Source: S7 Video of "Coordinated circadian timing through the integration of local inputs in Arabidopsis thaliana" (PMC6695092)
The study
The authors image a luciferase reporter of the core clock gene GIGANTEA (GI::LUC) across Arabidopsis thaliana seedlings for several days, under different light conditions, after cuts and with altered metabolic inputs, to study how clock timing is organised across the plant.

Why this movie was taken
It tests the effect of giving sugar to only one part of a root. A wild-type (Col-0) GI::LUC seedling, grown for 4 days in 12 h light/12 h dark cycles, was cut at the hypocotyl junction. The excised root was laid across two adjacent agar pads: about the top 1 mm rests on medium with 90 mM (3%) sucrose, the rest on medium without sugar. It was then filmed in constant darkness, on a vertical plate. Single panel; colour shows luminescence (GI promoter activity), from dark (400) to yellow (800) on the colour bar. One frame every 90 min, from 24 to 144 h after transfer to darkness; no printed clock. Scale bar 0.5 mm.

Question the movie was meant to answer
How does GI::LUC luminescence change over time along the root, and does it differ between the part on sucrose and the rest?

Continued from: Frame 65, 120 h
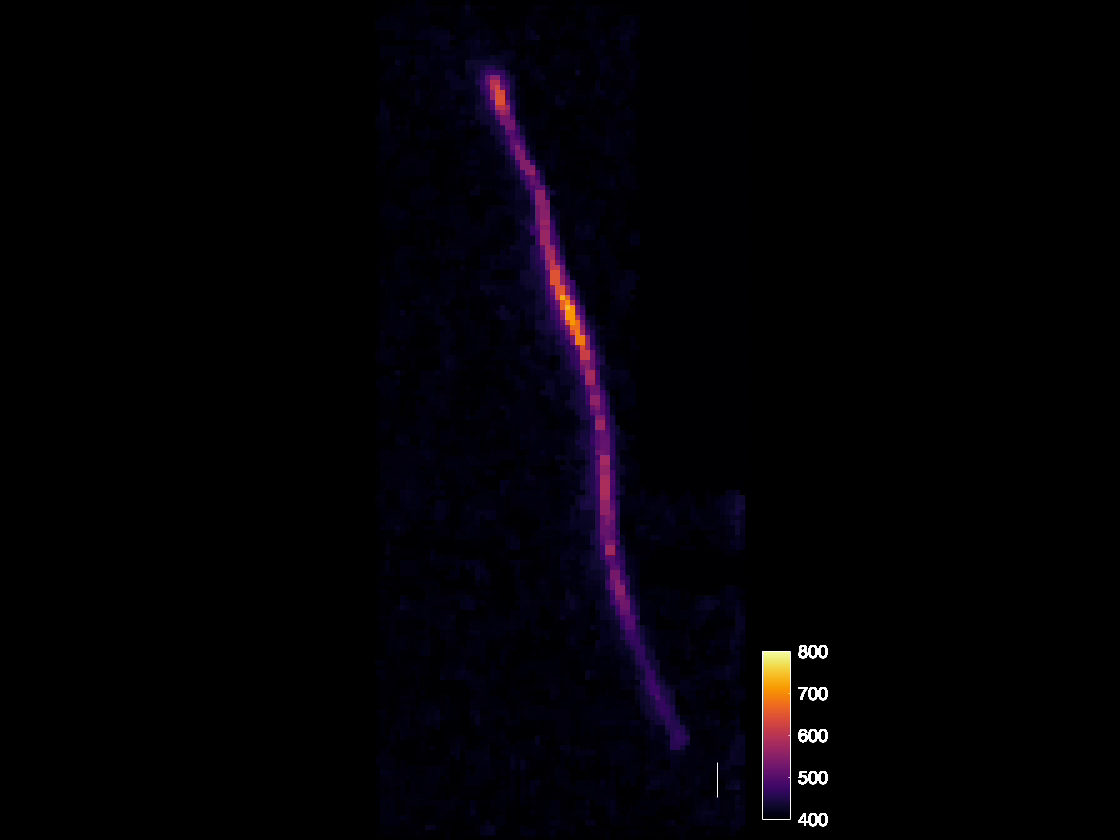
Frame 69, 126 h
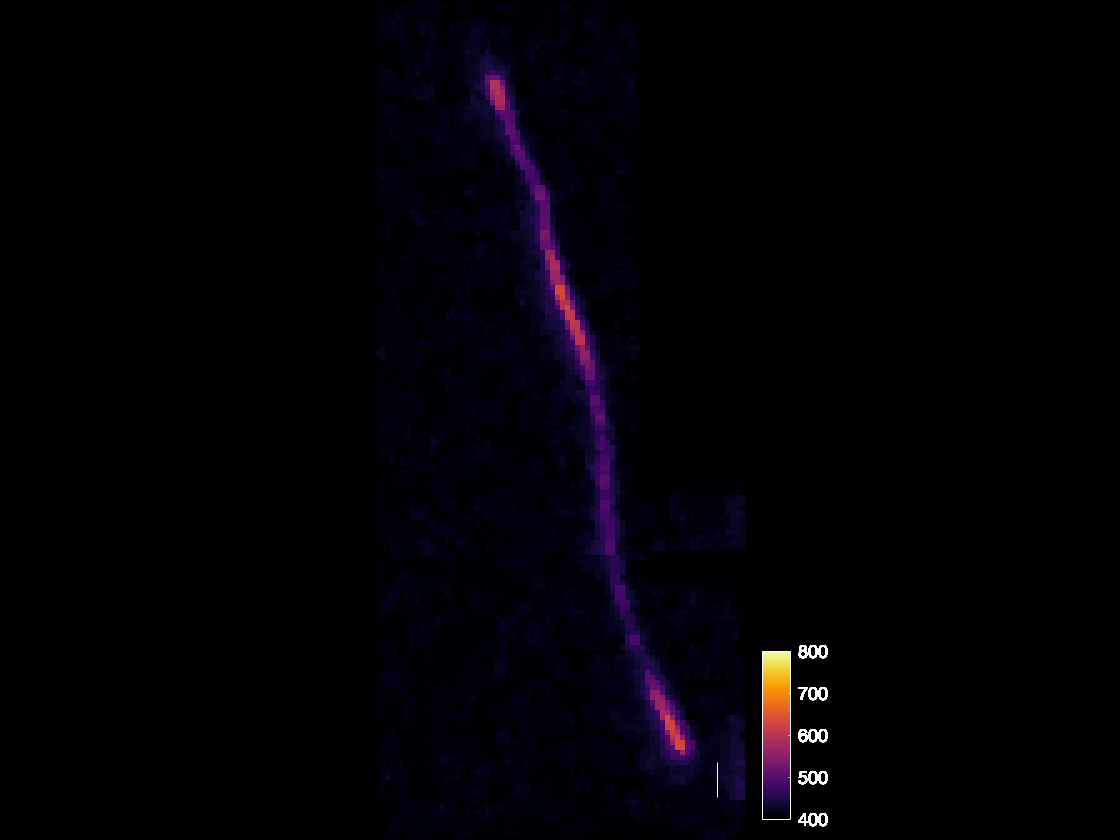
The clocks at the root tip are leaving their trough and starting a fifth GI rise while every other region is still in evening repression. Reporter activity turns up from about 450 at 120–122 h, first in the extreme tip at 123 h, then over the last 0.5 mm and almost 1 mm by 126 h, where it reaches about 640. The tip advances less than 0.2 mm, so growth cannot explain this shootward spread. Sequential release from repression, perhaps tuned by coupling between neighbours, is more likely.

The tip's troughs at about 72–73, 96–97 and 120 h suggest a cycle of about 24 h, although new cells keep entering this region. Tissue just shootward keeps falling to about 450–500, and the mid-root fades from about 730 to 630.

The sugar-fed end eases to about 600 without a clear upturn. Its lag behind the tip, some four hours at the last two troughs, now reaches at least 5 h, so its cycle is at most slightly longer than the tip's.

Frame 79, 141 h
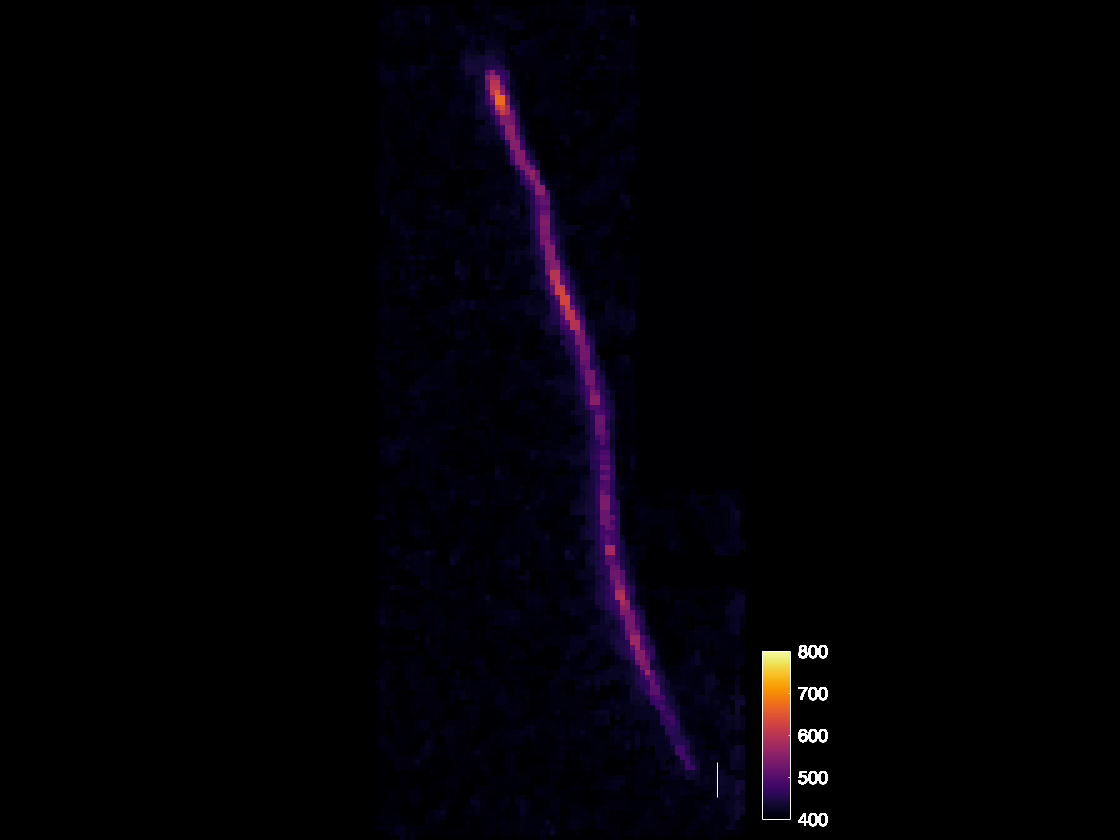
The fifth GI cycle runs shootward through the lower root as a phase sequence, with tip cells completing a whole peak while the mid-root passes its trough. Near-tip tissue crests at about 130 h near 800, then falls to 450–500 by 141 h, probably as evening repression returns. The strongest lower-root expression meanwhile moves shootward by almost 2 mm, at roughly 0.2 mm per hour, to a weaker zone, at 550–600, about 2.5–3 mm behind the tip. The tip grows only about 0.2 mm, so growth cannot carry the wave. Its crest comes about 22–23 h after the last, close to the 24 h between troughs. Smeared phases or weaker clocks could lower the crest shootward.

The sugar-fed end turns upward near 126–128 h, some 6 h after the tip, and stays high, at about 750–800, from 130 to 138 h before easing. Unfed cells near the boundary turn upward later, at about 128–131 h, and are still near their low crest at 141 h. The fed end also leads the mid-root, which bottoms near 133–135 h at about 540 and rebounds in place to 640. That trough comes about 26–27 h after its last, again arguing against a 28–30 h cycle. Sucrose thus seems to keep local cells ahead of both, with a strong output, without making them the root's earliest clocks.

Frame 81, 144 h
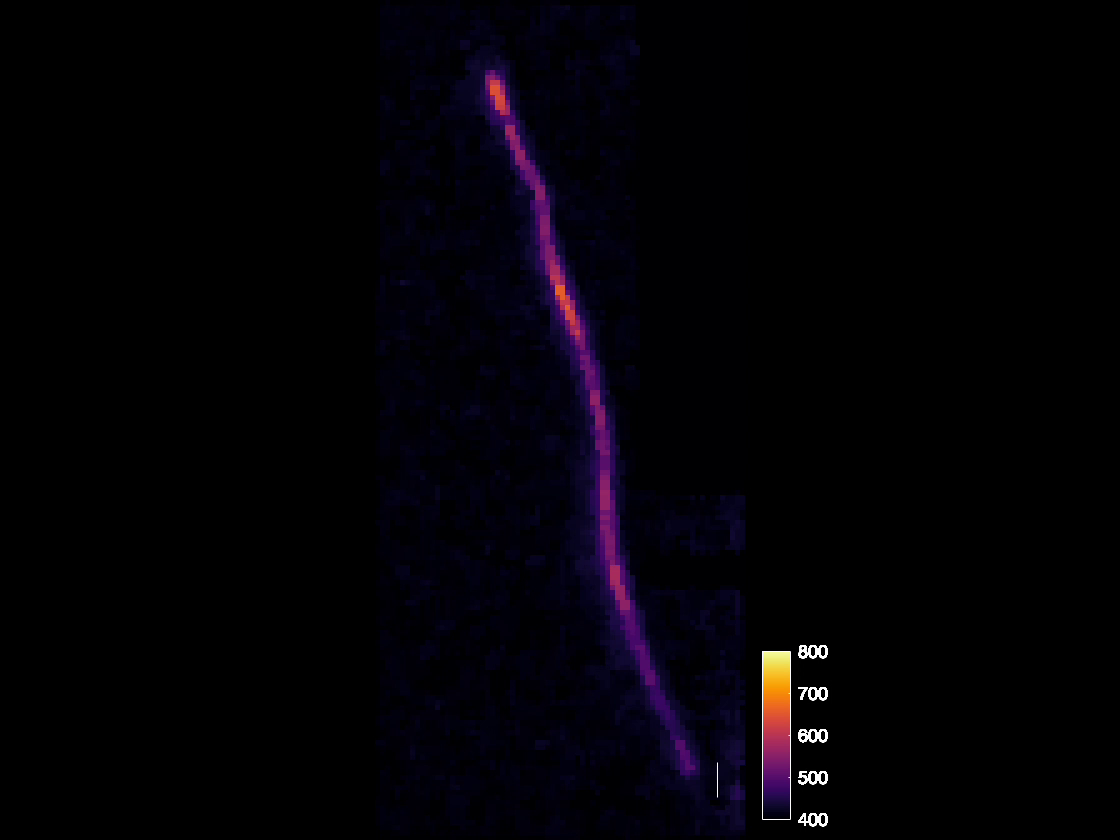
The clocks finish the movie running as separate phase zones, with fed cells entering repression while mid-root cells are still switching GI on. GI::LUC at the sugar-fed end eases from about 670–700 to 640, while the mid-root core, 3.3 mm from the cut, edges up in place from about 640 to 660. In the lower root, tissue 1.5–2.5 mm behind the tip drops from 550–600 to about 500, leaving the strongest expression near 3 mm. The fifth wave is thus still moving shootward, while the tip grows less than 0.1 mm. The tip stays near its trough; a faint brightening to about 500 is too small to call a sixth rise, although one is due near 144 h.

Over five days, the fed end moves from trailing its neighbours to leading them, yet the unfed tip remains the earliest tissue from the second cycle on, with a cycle as short. A companion root given mannitol loses most of its rhythm's height at the treated end and does not gain this late lead, so sucrose itself, rather than wounding or osmotic stress, probably sustains and speeds the local clock; with one root of each kind, that remains provisional.

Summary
This excised root behaves as a chain of local clocks, each repressing and releasing *GI* without light or shoot. From other work, CCA1/LHY repress *GI* around dawn and the evening complex at night. The clocks start broadly together: most of the root rises from 24 to 32 h, and the tip crests at 33–34 h. From about 50 h they separate into zones. Tissue near the tip is earliest, cresting near 58, 85, 107 and 130 h, about 24 h apart, and in later cycles each crest then passes shootward. The sugar-fed end crests near 38, 60, 87 and 110 h, then plateaus at 130–138 h. The mid-root, about 3.3 mm from the cut, is latest: it leaves saturation near 44, 70 and 99 h, crests at 115–117 h and cycles in about 27 h. By 102–107 h, tip and mid-root run nearly opposite. Rhythms persist to 144 h, while the root roughly doubles in length. Coupling could shape these waves, but staggered independent clocks could too. A tip-first wave also appears in an uncut seedling in darkness, so it needs neither cutting nor local sugar.

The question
Yes, but the difference builds slowly. GI::LUC oscillates along the whole root. The fed end trails its unfed neighbours in cycle one, crests within about an hour of them in cycles two and three (60–61 and 87–88 h), then leads by four to five hours (110 against 114 h) and by more in cycle five. Its troughs lead by about 2, 3, 4 and 6–7 h. Its cycle is thus about 24–25 h against 26–27 h beside it, which suggests a shorter local period rather than one early shift. The fed end also keeps its amplitude, while adjacent cells fall to a weak rhythm of about 490–580. The companion movie with mannitol at the same place is a cut, osmotic control. Its treated end crests at similar times to 87 h, but then weakens and crests near 115 h. Sucrose therefore probably sustains and speeds the clock locally, mostly within the first 0.5 mm. It does not make these cells earlier than the tip. One root of each kind leaves this provisional.

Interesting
1. Growth and rhythm separate at the tip. This root gains about 5 mm, whereas the mannitol root gains 0.2 mm at most, yet both tips crest at nearly the same hours. Sugar carried from the fed end may fuel growth while the tip clock runs without it. Fairly sure of the difference between these two roots, less of the cause; trace labelled sucrose, and repeat with a phloem-loading mutant.

2. The late mid-root zone does not depend on sugar. The mannitol root has a similarly bright zone, slow to fade, also about 3.3 mm from the cut. It may be tissue of a particular age, formed before cutting. Moderately sure; cut roots at different heights, and see whether the zone keeps its distance from the cut or its age.

3. A fixed patch about 2 mm behind the tip exceeds 800 at 81–87 h, then fades as growth leaves it behind. It might mark an early lateral root site. Low confidence, as no lateral root is visible; combine GI::LUC with a DR5 reporter and follow for longer.

